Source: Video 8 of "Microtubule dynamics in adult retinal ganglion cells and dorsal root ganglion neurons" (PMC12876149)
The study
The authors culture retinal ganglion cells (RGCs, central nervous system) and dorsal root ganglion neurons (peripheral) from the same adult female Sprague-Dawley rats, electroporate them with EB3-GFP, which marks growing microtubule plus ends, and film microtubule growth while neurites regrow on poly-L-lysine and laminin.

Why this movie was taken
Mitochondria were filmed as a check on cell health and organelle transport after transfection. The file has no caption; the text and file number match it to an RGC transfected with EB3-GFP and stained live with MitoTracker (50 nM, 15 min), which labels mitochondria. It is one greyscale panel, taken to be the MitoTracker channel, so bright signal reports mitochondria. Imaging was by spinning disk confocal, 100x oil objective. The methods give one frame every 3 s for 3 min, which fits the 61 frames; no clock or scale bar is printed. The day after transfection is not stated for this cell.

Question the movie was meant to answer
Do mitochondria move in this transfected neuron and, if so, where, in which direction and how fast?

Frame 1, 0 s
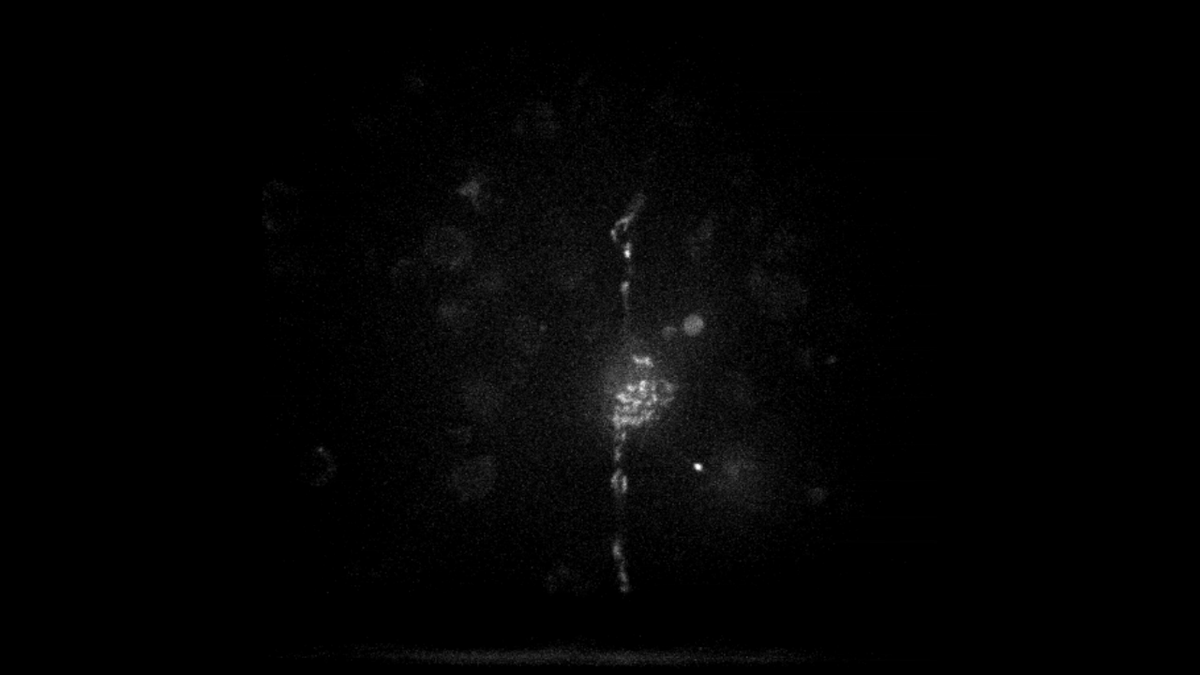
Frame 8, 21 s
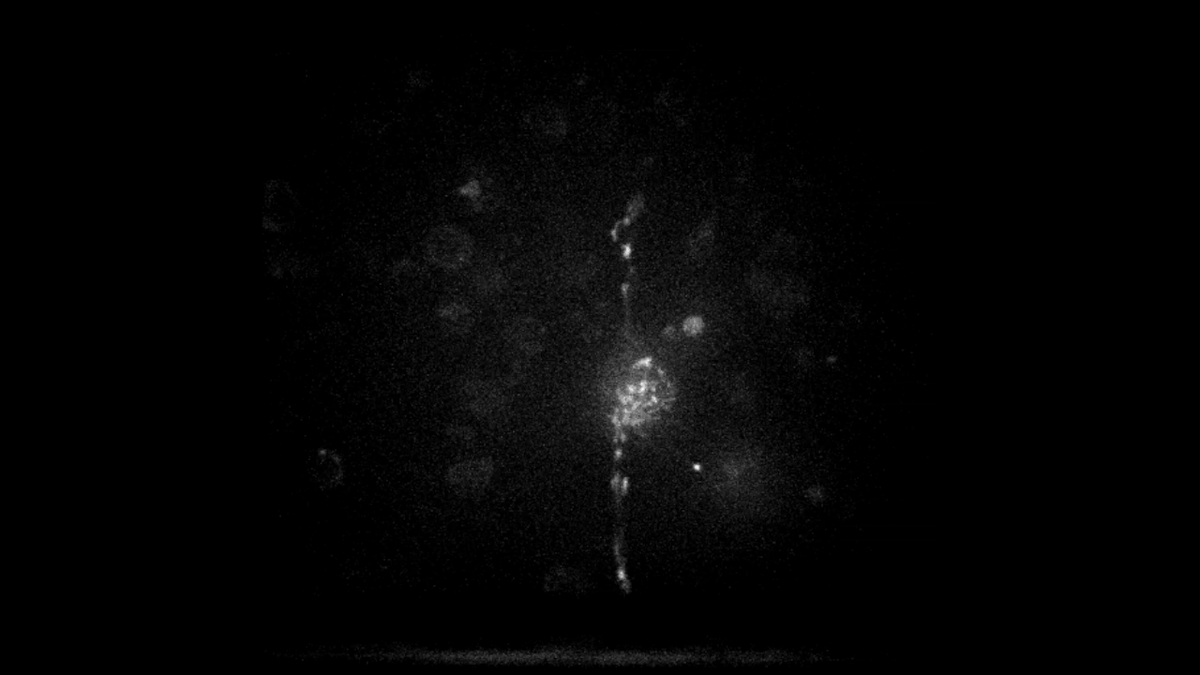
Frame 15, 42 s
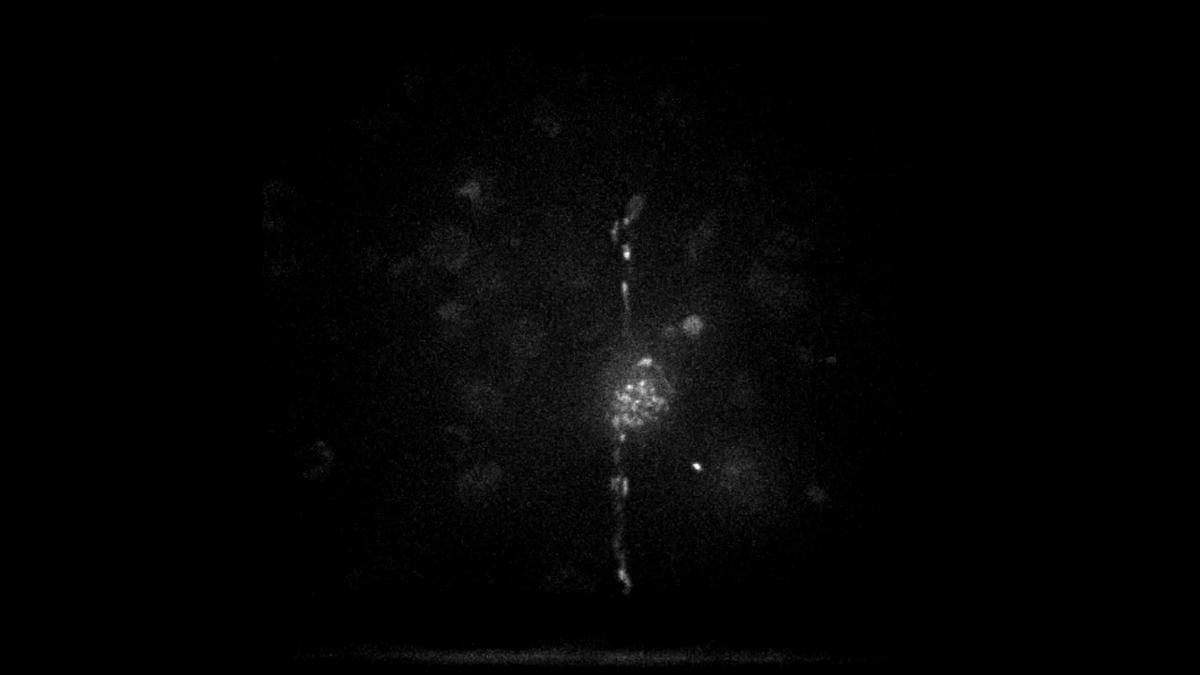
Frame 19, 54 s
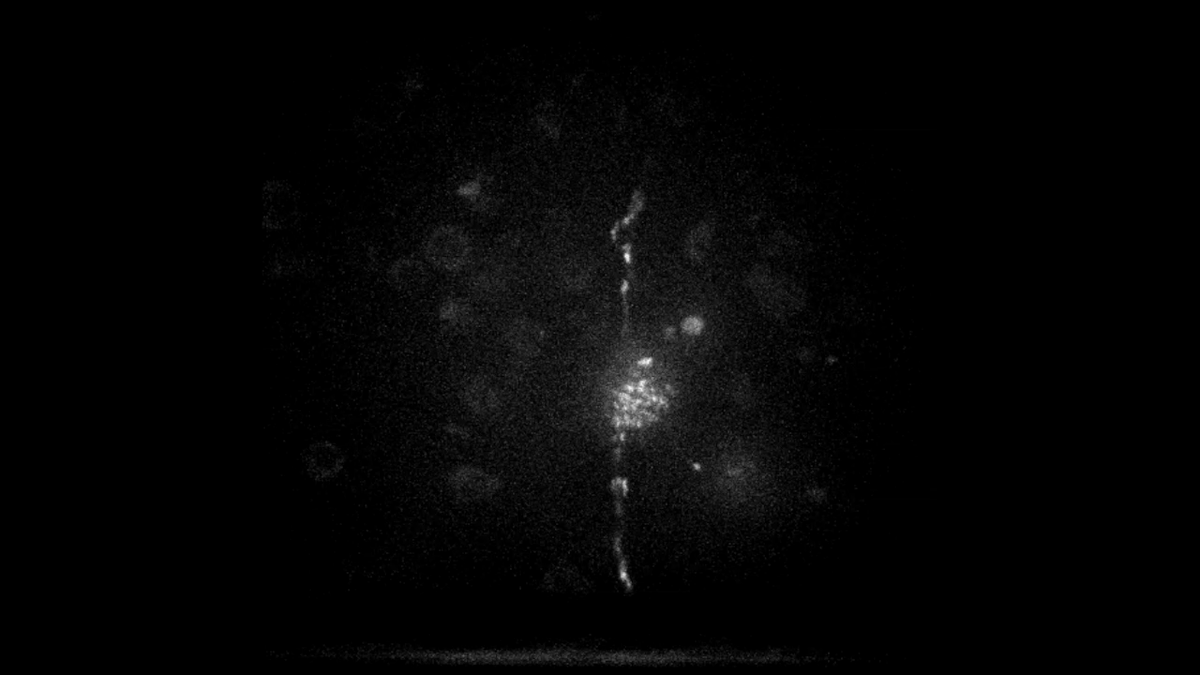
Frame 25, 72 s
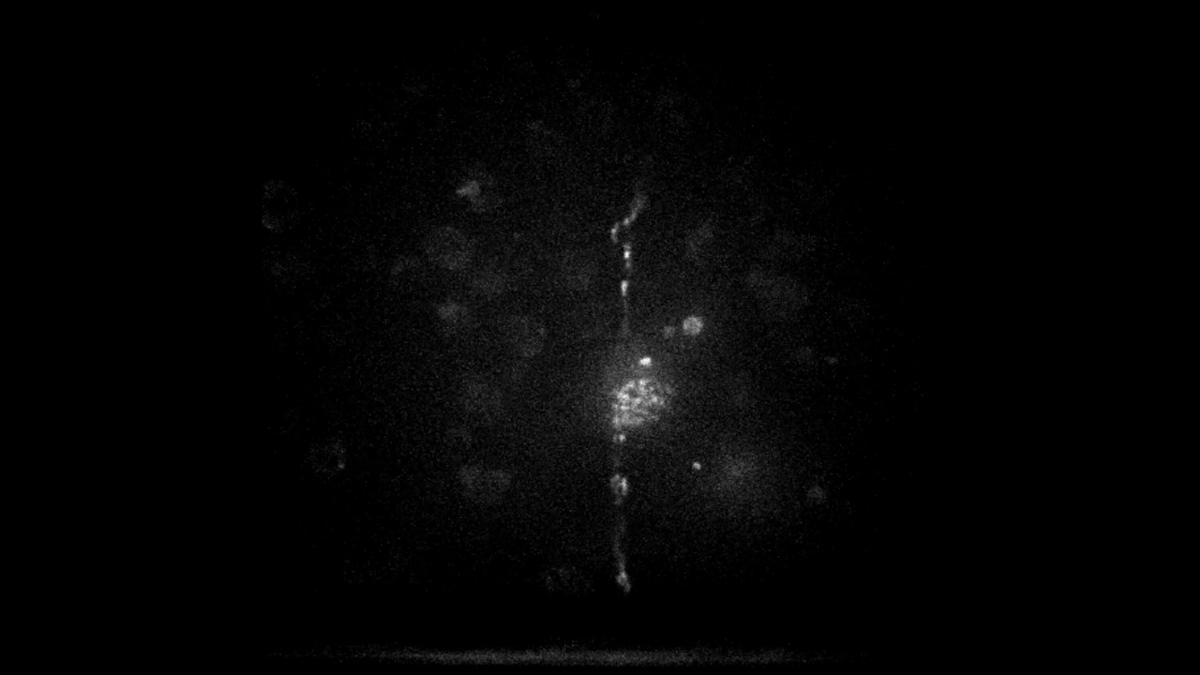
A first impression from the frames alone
The only fast run is in a thin, nearly unlabelled process, not in either mitochondria-rich neurite. Seen: one small body moves outward in a line from about 27 s, overlaps the isolated docked spot at 39-42 s, lies beyond it at 45-48 s and is then lost. No comparable run appears in the two obvious neurites over 180 s. Inference: motility may differ between processes of one neuron, with the sparse process perhaps a regrowing axon and the fuller ones stable stores of docked mitochondria. If so, a low whole-cell motility count would hide an active process. One event cannot establish this, and movers are easier to see where labelling is sparse.

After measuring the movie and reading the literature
One mitochondrion runs, along a thin neurite
In one rat retinal neuron, one small mitochondrion ran outward along one faint thin process while the two processes packed with mitochondria showed no equally bright run in three minutes, an event the source paper already shows in its Figure 6.

The boldest claim that can be kept is small: one run, in one of three processes, in one cell, in one 3-minute film. The tests that would explain it, namely the EB3 channel of this cell, polarity markers and counts over many cells, cannot be run here.

The run is real. A small mitochondrion appears near the lower right edge of the cell body at 27 s, moves outward in a straight line, overlaps a parked one at 39-42 s, is beyond it at 45-48 s and then drops out of detection. It covers about 57 pixels in 21 s, at more than six times noise, roughly 1 um/s by the paper's scale bar, with 2-3 fold uncertainty. With the frames of the run left out, a faint line remains along its route and is absent from parallel controls; the last stretch to the soma is unresolved. That the process belongs to this neuron is inferred.

In the two fuller neurites no sustained run was found. Simulated runs as bright as the real one were recovered 25 of 25 times in each, so the absence holds at that brightness. Dimmer ones were not: at about a quarter of that brightness, 24 of 25 were found in the thin process but only 6 and 2 of 25 in the others. Movers are indeed easier to see where labelling is sparse, as the first reader warned. A brief shift does occur in the lower neurite.

The contrast carries little weight. One run falls in the thin process by chance with probability 0.29 by length. In DRG Video 5, on 3 of 4 selected paths, mitochondria travel through stretches full of parked ones, so running is not confined to sparse neurites, at least in that cell type. No second RGC mitochondrial movie was available.

The source paper already prints this. Fig. 6E-G shows this cell with both mitochondria marked, and kymographs K1 (upper neurite) and K2 (thin process). The legend reports rapid anterograde transport in K2 and reduced motility in denser neurites, citing Video 8. The printed K2 also shows the track going on after 48 s, which I could not recover. Fig. 5B shows a different RGC without neurites and Fig. 3 is EB3 only. Elsewhere, similar transport and mostly stationary mitochondria are described in hippocampal axons, falling motility with age in cultured RGCs and docked dendritic mitochondria in mature retina.

Only the axon-versus-store idea is outside the paper, and it is untested.

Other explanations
Rivals to the contrast and to the ownership; they are not mutually exclusive.
1. Chance: similar low run rates everywhere, one run seen (about 55%). For: n=1, chance 0.29 by length, p = 0.2 by bodies; Video 5. Against: the paper states that denser neurites generally had lower motility, without a per-neurite statistic.
2. Detection bias: dimmer or shorter runs hidden in full neurites (about 30%, raised after). For: amplitude 20 recovered 24/25 thin, 6/25 upper, 2/25 lower. Against: runs as bright as the observed one recovered 25/25 in each.
3. Process belongs to another cell (about 15%). For: join to soma unresolved (0.6 +/- 0.48), a blurred cell at the far end. Against: first seen near the soma edge, heading away from it.
4. Debris or noise (under 3%). Against: 7 fitted positions on one line, SNR over 6, stationary line beneath.
5. Sparse process is a regrowing axon with truly higher motility (about 10%). For: fits the contrast. Against: no marker, one run.

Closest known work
Nearest: PMC12876149 (opened, source): same cell, same event, same dense-versus-sparse contrast. Left as new: only the untested idea that the sparse process is an axon and the full ones are stores.
PMC9983700 (opened passages): MitoTracker in cultured rat RGCs; motile fraction and anterograde share fall with age; only the longest neurite taken as candidate axon, so neurites of one cell are not compared.
PMC4749546 (opened passages): RGC dendrites in mouse retina, about 30% of mitochondria motile at P9, none seen at P21; supports docked dendritic mitochondria, but not regrowing adult cells.
PMC4865487 (opened passages): hippocampal axons, anterograde average 0.61 um/s, denser stationary mitochondria near the soma, movers fusing and splitting with stationary ones.
PMC2515853 (opened passages): cites others reporting similar mitochondrial velocity and anterograde/retrograde rates in axons and dendrites, which argues against a simple axon/dendrite rule.

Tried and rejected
Continuation after 48 s: faint candidates near (767,513), (782,515), (807,519) at f21, f22, f27 do not stand clear of other peaks in the same frames and wide kymographs show no track, although the printed K2 does. Fast fade of the docked spot: signal fell from about 11,700 to about 5,000 while the soma stayed roughly level, but it was falling before the mover arrived, so not taken as exchange; unexplained (bleaching or potential loss not separated). Lower-neurite shift at about f46-50: rejected as a comparable sustained run. My first injection test (40/40) had no score threshold and only one brightness, so it overstated sensitivity; a check replaces it.

